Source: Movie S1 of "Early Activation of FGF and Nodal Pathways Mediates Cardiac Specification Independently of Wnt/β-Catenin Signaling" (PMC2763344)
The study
The authors join pieces of anterior endoderm (AE) from early gastrula Xenopus embryos (stage 10-10.25) to pluripotent ectodermal explants called animal caps (AC, stage 8.5), normally three caps per endoderm piece. They culture these AC/AE conjugates and test whether heart tissue forms in them and which signalling pathways matter.

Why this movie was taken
It is part of the basic description of the conjugate assay. It shows AC/AE explants cultured until stage 45, longer than the early tadpole stages (about stage 34) used for most marker tests. No inhibitor, injection or other treatment is mentioned for these explants. No marker or stain is mentioned, so the green tint should not be read as a reporter. Single panel, with two explants in view; the paper does not say which part of each comes from the animal cap or the endoderm. There are 126 frames of 320 by 240 pixels. Frame interval, total duration and scale are not given.

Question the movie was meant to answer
Do the explants show any movement at this stage, and if so, where and of what kind?

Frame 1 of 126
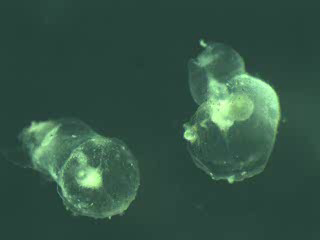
Each explant began as anterior endoderm from an early gastrula, wrapped in animal caps that on their own would form little but epidermis. The assay asks whether signals from the endoderm can push these pluripotent cells, or cells next to them, into a heart program. In the intact embryo, heart precursors are mesoderm specified near anterior endoderm; they build a muscular tube that starts beating in the mid-30s stages and is chambered by stage 45. Heart muscle made here should therefore give itself away by contracting rhythmically from its own pacemaker activity, without nerves or circulation.

By now both explants have organised into thin-walled, fluid-filled sacs, each holding compact tissue. The transparent walls are probably epidermis from the caps, inflated by ion and water transport into a closed cavity. Inside, denser tissue scatters more light: the larger explant has an opaque core abutting a smooth, rounded, more translucent lobe, with strands tethering the core toward the wall and dark specks that may be pigment cells. The smaller explant holds a compact mass with a small rounded knob. These inner lobes are plausible sites for muscle, but shape cannot identify heart, and a single frame cannot show whether anything beats.

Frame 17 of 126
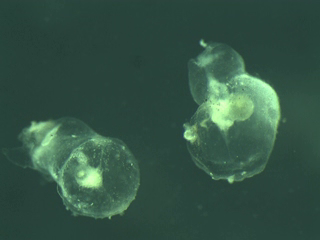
The larger explant is beating. A speckled, paler block of tissue, set between the opaque core and the neck where the small upper vesicle joins the main sac, jerks toward the neck and falls back once every four frames, four times in this stretch. Each stroke is only about one hundredth of the sac's width, but the block drags the top of the core with it and moves the core's tapered tip and the strand below, while the sac wall beside it stays still. A movement this fast, repeatable and confined is what self-exciting muscle produces; drift, cilia or a shaken dish would carry wall and core together.

The smaller explant's knob and bright mass also shuttle up and down inside their sac, by less than half that fraction of sac width, taking between two and three frames per cycle. Because two tissues in one dish keep different times, each probably follows its own pacemaker. With so few frames per cycle the true rates could be faster than they look.

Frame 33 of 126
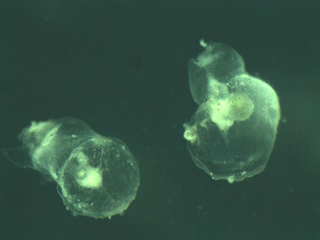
Both explants keep beating. In the larger one, the speckled block pulls toward the neck about every four frames, at the same pace as before, and each pull tugs the opaque core after it by about half the distance. The core's tip and the strand below follow, so the strand does carry force from the contracting tissue to the fluid-filled cavity's far side. The translucent lobe shifts less, and mainly where it joins the core, so it is probably being tugged rather than doing most of the work.

The smaller explant's knob and mass go on shuttling at their own quicker pace. A rhythm that neither speeds, slows nor pauses is the signature of a pacemaker with electrically coupled cells behind it, and it fits heart muscle better than the sporadic twitching expected of skeletal muscle. Both sacs hold their volume, so the beat works against a steady background.

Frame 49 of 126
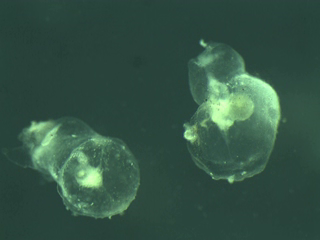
The larger explant's beat continues without a missed cycle: the speckled block pulls neckward four more times. The interval lasts almost exactly four beats, so its first and last frames both catch the block drawn toward the neck and look alike, although the tissue has moved between them. The block also changes shape during each cycle: its flank nearest the lobe draws inward at a different moment from the neckward pull. Tissue merely towed by a neighbour would move as one piece, so contractile cells probably lie in the block itself, with different parts shortening in turn.

The dark specks over the core ride with this movement, while those in the nearby sac wall stay fixed. In the smaller explant, the knob and mass continue their faster shuttle, and the pale arm above swings crosswise out of step with them, so this tissue too is deforming rather than being carried as a whole.

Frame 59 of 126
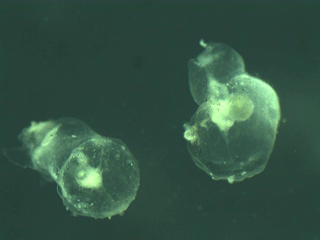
The larger explant goes from a contracted to a relaxed state over this stretch, passing through two more beats. The speckled block starts drawn toward the neck, pulls again twice at the usual four-frame spacing, and ends lowered against the opaque core, which has also settled back. The translucent lobe's inner side shifts slightly with each cycle and its far edge less, so the lobe is at most weakly active.

In the smaller explant, the knob starts raised toward the pale arm and ends lower, making the tissue beside it look broader, after several of its own quick cycles. That broadening is therefore one phase of a repeated movement rather than a lasting change of shape. The two rhythms keep their separate paces, as expected of two pieces of muscle with no electrical connection.

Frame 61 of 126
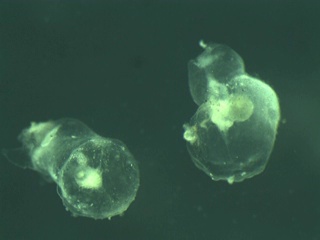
The larger explant contracts here: the speckled block goes from its lowered position to a full pull toward the neck, taking the top of the opaque core with it. The smaller explant's knob and mass rise toward the pale arm and drop back within the same two frames, one cycle of their faster rhythm.

Both explants also shift together in the same direction by slightly less than the block's stroke, and sac walls, cores and outgrowths move equally. Muscle in one sac could not carry its separate neighbour along, so a nudge to the dish or microscope is the likelier cause. This shared shift partly masks the beat, because the dish moves opposite to the block's pull; the contraction shows when the block is compared with its own sac wall.

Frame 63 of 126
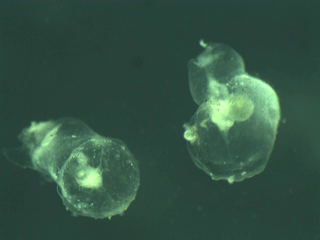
The larger explant relaxes. The speckled block drops back from the neck to its lowered position, and the core beneath it settles by about half as much. The recovery takes two frames, about half a beat, so pull and release share the cycle fairly evenly. Elastic recoil of the stretched core and strand probably helps to return it.

The dish is meanwhile moving back after its nudge, shifting both explants together, so only movement against each sac's own wall can be assigned to muscle. By that measure the smaller explant's knob and mass are rising slightly, and the pale arm swings across and back. The shared disturbance has not upset either rhythm, which argues that the beats arise inside the tissue.

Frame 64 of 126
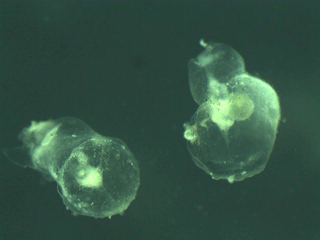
The larger explant is at the turn of its cycle, with the next contraction starting. The speckled block is still near its lowest position, but its flank nearest the translucent lobe is drawing inward, and the lobe's inner side and the core have begun to shift toward the neck. Tissue that starts at one side before the whole block moves suggests that shortening is staggered across the block, as when excitation passes from cell to cell.

In the smaller explant, the knob and pale surroundings appear to rise, but most of this comes from the whole dish moving back and from the sac moving with it. Measured against its own sac, the knob sinks very slightly from the arm, so this step is not an inward stroke. It belongs to the downward part of the quick shuttle already under way.

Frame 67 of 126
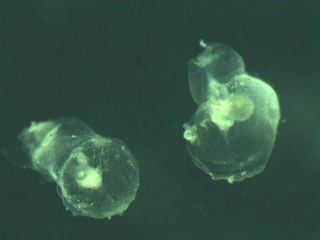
The larger explant completes another contraction and relaxation. The speckled block pulls toward the neck in the first frame of this interval, then returns to its lowered position by the end, and the opaque core follows both ways.

The smaller explant's knob also completes a stroke: it rises toward the pale arm at first and ends lower, with fuller tissue around it. This is a short, reversible movement against the sac's own wall, repeated at the pace seen since the start, so it is relaxation within a running rhythm rather than recovery from a lone twitch. The whole sac rocks slightly from frame to frame too, which adds to the knob's apparent travel but does not explain its movement relative to the wall.

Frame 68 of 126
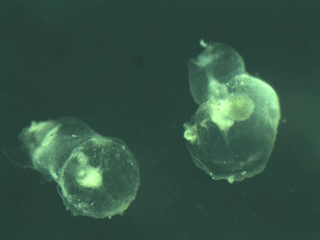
The smaller explant's inner tissue makes one of its largest strokes in this step. The knob and bright mass are drawn up toward the pale arm, while the arm swings back from the mass, so the gap between them changes shape in a way a rigid shift could not produce. Growth or rearrangement could not act within one frame; muscle shortening can. It is another cycle of the same quick rhythm, and probably looks larger because this frame happens to catch its extreme.

The larger explant's speckled block is still nearly at its lowest, but its core and the inner side of the translucent lobe are already shifting toward the neck, the same staggered start seen in the cycle before. The two explants are thus caught at different phases, further evidence that neither the dish nor the illumination is driving them.

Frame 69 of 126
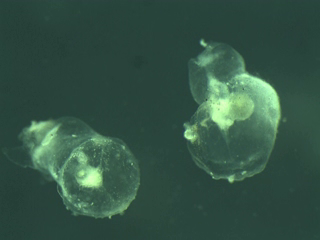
Both explants make a full half-cycle in this single step, in opposite senses. The larger one contracts: its speckled block jumps from lowered to fully drawn toward the neck, pulling the core with it. The smaller one relaxes: its knob and mass drop back from the arm by about the amount they had just risen.

The dish also shifts slightly, carrying both explants in the direction of the larger one's pull. That hides the knob's return unless it is compared with its own sac wall, and exaggerates the block's stroke if it is not. With the shared part set aside, both movements remain. A stroke completed within one frame also means that the frames are coarse relative to the contraction, so its exact speed cannot be read.

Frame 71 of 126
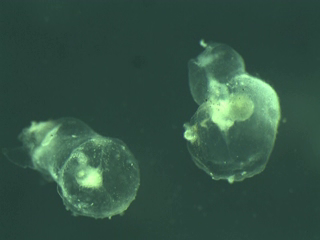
The larger explant relaxes over these two steps. The speckled block falls from its full neckward pull to its lowered position, and the opaque core, its tapered tip and the strand settle back with it. The lobe's inner side recovers as well, while the nearby wall stays fixed, so the force is transmitted through the tissue strand by strand and does not deform the sac.

The smaller explant's knob makes a shallower rise and starts to fall, and the pale arm swings across, so its rhythm also continues. Its strokes look uneven because fewer than three frames fall in each cycle, so some catch the extreme and others the middle; unevenness is not by itself evidence of irregular beating.

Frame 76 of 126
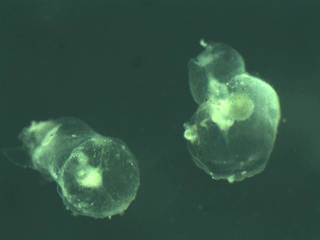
Both explants beat on schedule. The larger one's speckled block makes one complete pull toward the neck and returns, four frames after the previous pull, and the core follows. The smaller one's knob and mass rise twice, about three frames apart, which is the pace of that tissue throughout.

The larger explant has now contracted about eighteen times at an unchanging interval. Such regularity without nerves or circulation is what a cardiac pacemaker gives; gut muscle, by contrast, usually contracts slowly and in waves. The movement alone still cannot name the muscle. In conjugates made the same way, a heart-muscle gene, *myl7*, was expressed in the cap-derived tissue beside the endoderm by stage 34, and the ventricular gene *myl3* was present at stage 43 [PMC6411699], so heart muscle is the leading explanation here.

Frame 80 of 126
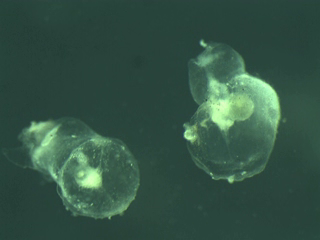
The larger explant's speckled block contracts early in this interval and has relaxed by its end, one further beat at the same spacing, with the core pulled and released in turn.

In the smaller explant, the knob and mass complete more than one quick cycle and finish low, while the pale arm ends swung toward the mass, which fills the gap beside the knob. Arm and mass move along different directions and out of step, so the contractile tissue probably spans both instead of lying in the knob alone. The whole round sac has also begun to rock visibly from one frame to the next, while the other explant's walls do not move with it. Contractions pushing on the sac from inside could rock it, but so could a loose contact with the dish, and the rocking does not keep the knob's rhythm.

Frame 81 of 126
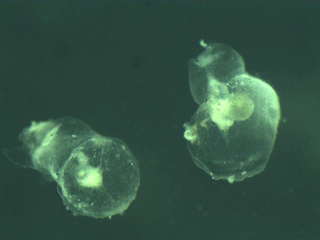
Both explants contract in this single step. In the larger one, the speckled block jumps toward the neck and pulls the opaque core after it. In the smaller one, the knob and mass are drawn up toward the pale arm, and the arm moves back from its earlier reach, opening the gap beside the knob.

The whole smaller sac rocks the same way at once, by about as much as the knob moves within it, which doubles the apparent stroke; the rest is real shortening inside the sac. The two contractions coincide only by chance, since the explants keep different paces and were in opposite phase a few beats earlier. This shifting phase is a clear sign of two independent pacemakers.

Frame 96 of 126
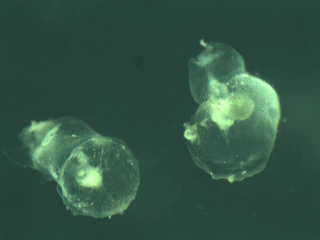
Both explants keep beating through this longer stretch. The larger one starts contracted, and its speckled block pulls toward the neck three more times at the same four-frame spacing, then ends relaxed. Each stroke is as large as at the start of the movie, so the muscle shows no fatigue and the core, tip and strand still yield elastically to it.

The smaller explant's knob and mass pass through about six of their quicker cycles, with the pale arm swinging out of step. The sac's rocking persists beside this movement without replacing it. Beating tissue in an explant with no circulation must be supplied by diffusion, as early frog hearts and whole embryos can be: *Xenopus* embryos lacking any heartbeat still reach swimming tadpole stages on diffused oxygen [PMC2786259].

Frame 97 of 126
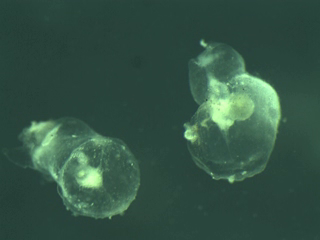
The larger explant contracts in this step. Its speckled block moves from a partly lowered position to a full pull toward the neck, and the core follows. The whole dish shifts a little in the opposite direction at the same moment, so the block seems to move less than it does relative to its own wall.

In the smaller explant, most of the visible change is that shared shift plus a rock of the round sac. Within the sac the knob rises only slightly and the arm swings back a little, so this frame catches the middle of a cycle rather than its extreme. The blurred rim of the knob is therefore weak evidence for any particular phase.

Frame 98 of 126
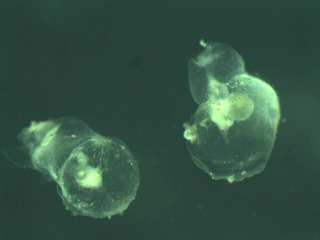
Both explants relax from their last contraction. The larger one's speckled block is about halfway back from the neck, and the core is sinking with it. The smaller one's knob and mass drop away from the pale arm, which separates them and makes the knob's rim crisp again.

This reversal within one frame is the return stroke of rhythms that have run without interruption, so it needs no change of focus to explain it. Which way the smaller explant's muscle shortens is less certain: drawing the knob up is the likelier active stroke because it brings mass and arm together, but the fibres cannot be seen, and the opposite is possible.

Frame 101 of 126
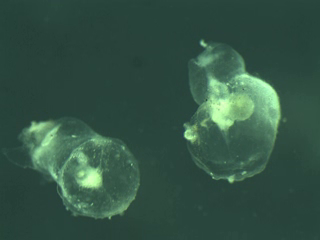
The larger explant finishes relaxing and then contracts again within these three steps: the speckled block drops to its lowest position, holds briefly, and pulls fully toward the neck. The core and the inner side of the translucent lobe are tugged with it, and the strand shifts at its upper end, whereas the sac wall and the specks in it stay in place. The whole explant is thus not being carried along; one part moves against the rest.

The smaller explant's knob rises and falls once, with the arm swinging across and back. Neither rhythm has changed pace. The steady period over some twenty-five beats in the larger explant makes a hidden or intermittent beat unnecessary as an explanation: this is a continuous one.

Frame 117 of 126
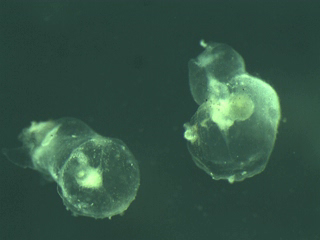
The larger explant beats four more times, with the speckled block pulling toward the neck at the same spacing as at the start. The interval spans four beats almost exactly, so both its ends catch the block contracted and the tissue looks unchanged, although it has relaxed and shortened repeatedly between them. The smaller explant's knob, mass and arm go through about six of their faster cycles, with slightly smaller strokes than at their strongest.

The pace of the larger explant has stayed constant, and its stroke nearly so. Sustained, tireless rhythm is what heart muscle does and skeletal muscle does not, and in frog animal caps driven toward heart by GATA4 the muscle formed is cardiac rather than skeletal and can beat [PMC4798847]. The sacs hold their volume, so the beats move tissue inside a cavity without pumping it out.

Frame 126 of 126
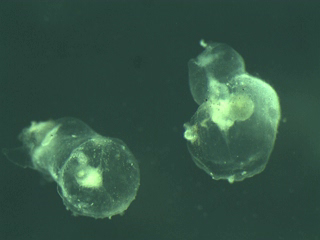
Both explants are still beating as the movie ends. The larger one's speckled block contracts twice more and stops partway through relaxing. The smaller one's knob makes several quick strokes and ends drawn up toward the pale arm, which has swung back from the mass.

Over the whole movie the larger explant has made about 32 contractions, one every 3.96 frames, without a pause or change of pace. The smaller explant keeps a separate rhythm of about 2.6 frames, though so few frames per cycle could disguise a faster one. Each movement is local: a block beside the neck tugging its core in one explant, and mass and arm moving out of step in the other, with the walls nearly still apart from rocking and dish shifts. Two steady, independent rhythms fit self-paced heart muscle in both. A cardiac marker such as troponin at these two sites would confirm the identity, and a known frame interval would give the rate.

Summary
Anterior endoderm was joined to pluripotent animal caps to ask whether its signals lead to heart tissue. By stage 45, heart muscle should show itself by beating from its own pacemaker. Both explants are thin-walled sacs, probably cap-derived epidermis inflated with fluid, enclosing compact tissue, and both beat from the first frames to frame 126.

In the larger explant, a speckled block between the opaque core and the neck of the sac pulls toward the neck once every 3.96 frames, about 32 times, with no pause or change of pace. It tugs the core by about half as much, moves the core's tip and strand, and shifts the translucent lobe slightly. In the smaller explant, the knob and bright mass shuttle within the sac about every 2.6 frames, and the pale arm swings out of step with them. Both explants also shift together around frames 60–64 and later, as a nudged dish would cause, and the smaller sac rocks as a whole, mainly after about frame 60. The sacs keep their form and volume.

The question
Yes. Both explants show regular, sustained, local contraction. The larger one's is the clearest: a stroke of about one hundredth of the sac's width in the block beside the neck. The smaller one's, in the mass, knob and arm, is less than half as large for its sac. Each rhythm is absent from the other explant, so flicker, illumination or dish movement cannot produce them, and each tissue probably has its own pacemaker.

The kind of movement fits heart muscle. Conjugates of this type express *myl7* in cap-derived tissue beside the endoderm at stage 34 and *myl3* at stage 43 [PMC6411699]. The movie itself carries no marker, so cardiac identity is inferred. The frame interval is unknown, so no rate per minute can be given, and beats sampled two to four times per cycle could really be faster.

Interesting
First, parts of the larger explant's block move at different moments: the flank nearest the lobe draws inward, and the whole block then pulls toward the neck. This may be excitation spreading from a pacemaker region, or two pieces of muscle contracting in turn. Confidence in the staggered timing is good, in its direction low at about four frames per beat. Fast imaging with a calcium reporter would show where each beat begins.

Second, the larger explant's smooth lobe and opaque core are mostly tugged and may be endoderm. Conjugates at stage 43 express liver and intestine genes [PMC6411699], so liver- or gut-like tissue next to heart is plausible. Confidence is moderate that most of the force comes from the block, low in the names. Labelling caps and endoderm differently, then staining for troponin and endoderm genes, would test whether the beating block came from the cap.

Third, the smaller sac's rocking has its own pace, close to every second frame, and grows after the dish is disturbed. A second contractile site could drive it, or the sac could have loosened from the dish. Confidence is low. Pinning the sac, or stopping the beat with a calcium-channel blocker, would distinguish these.

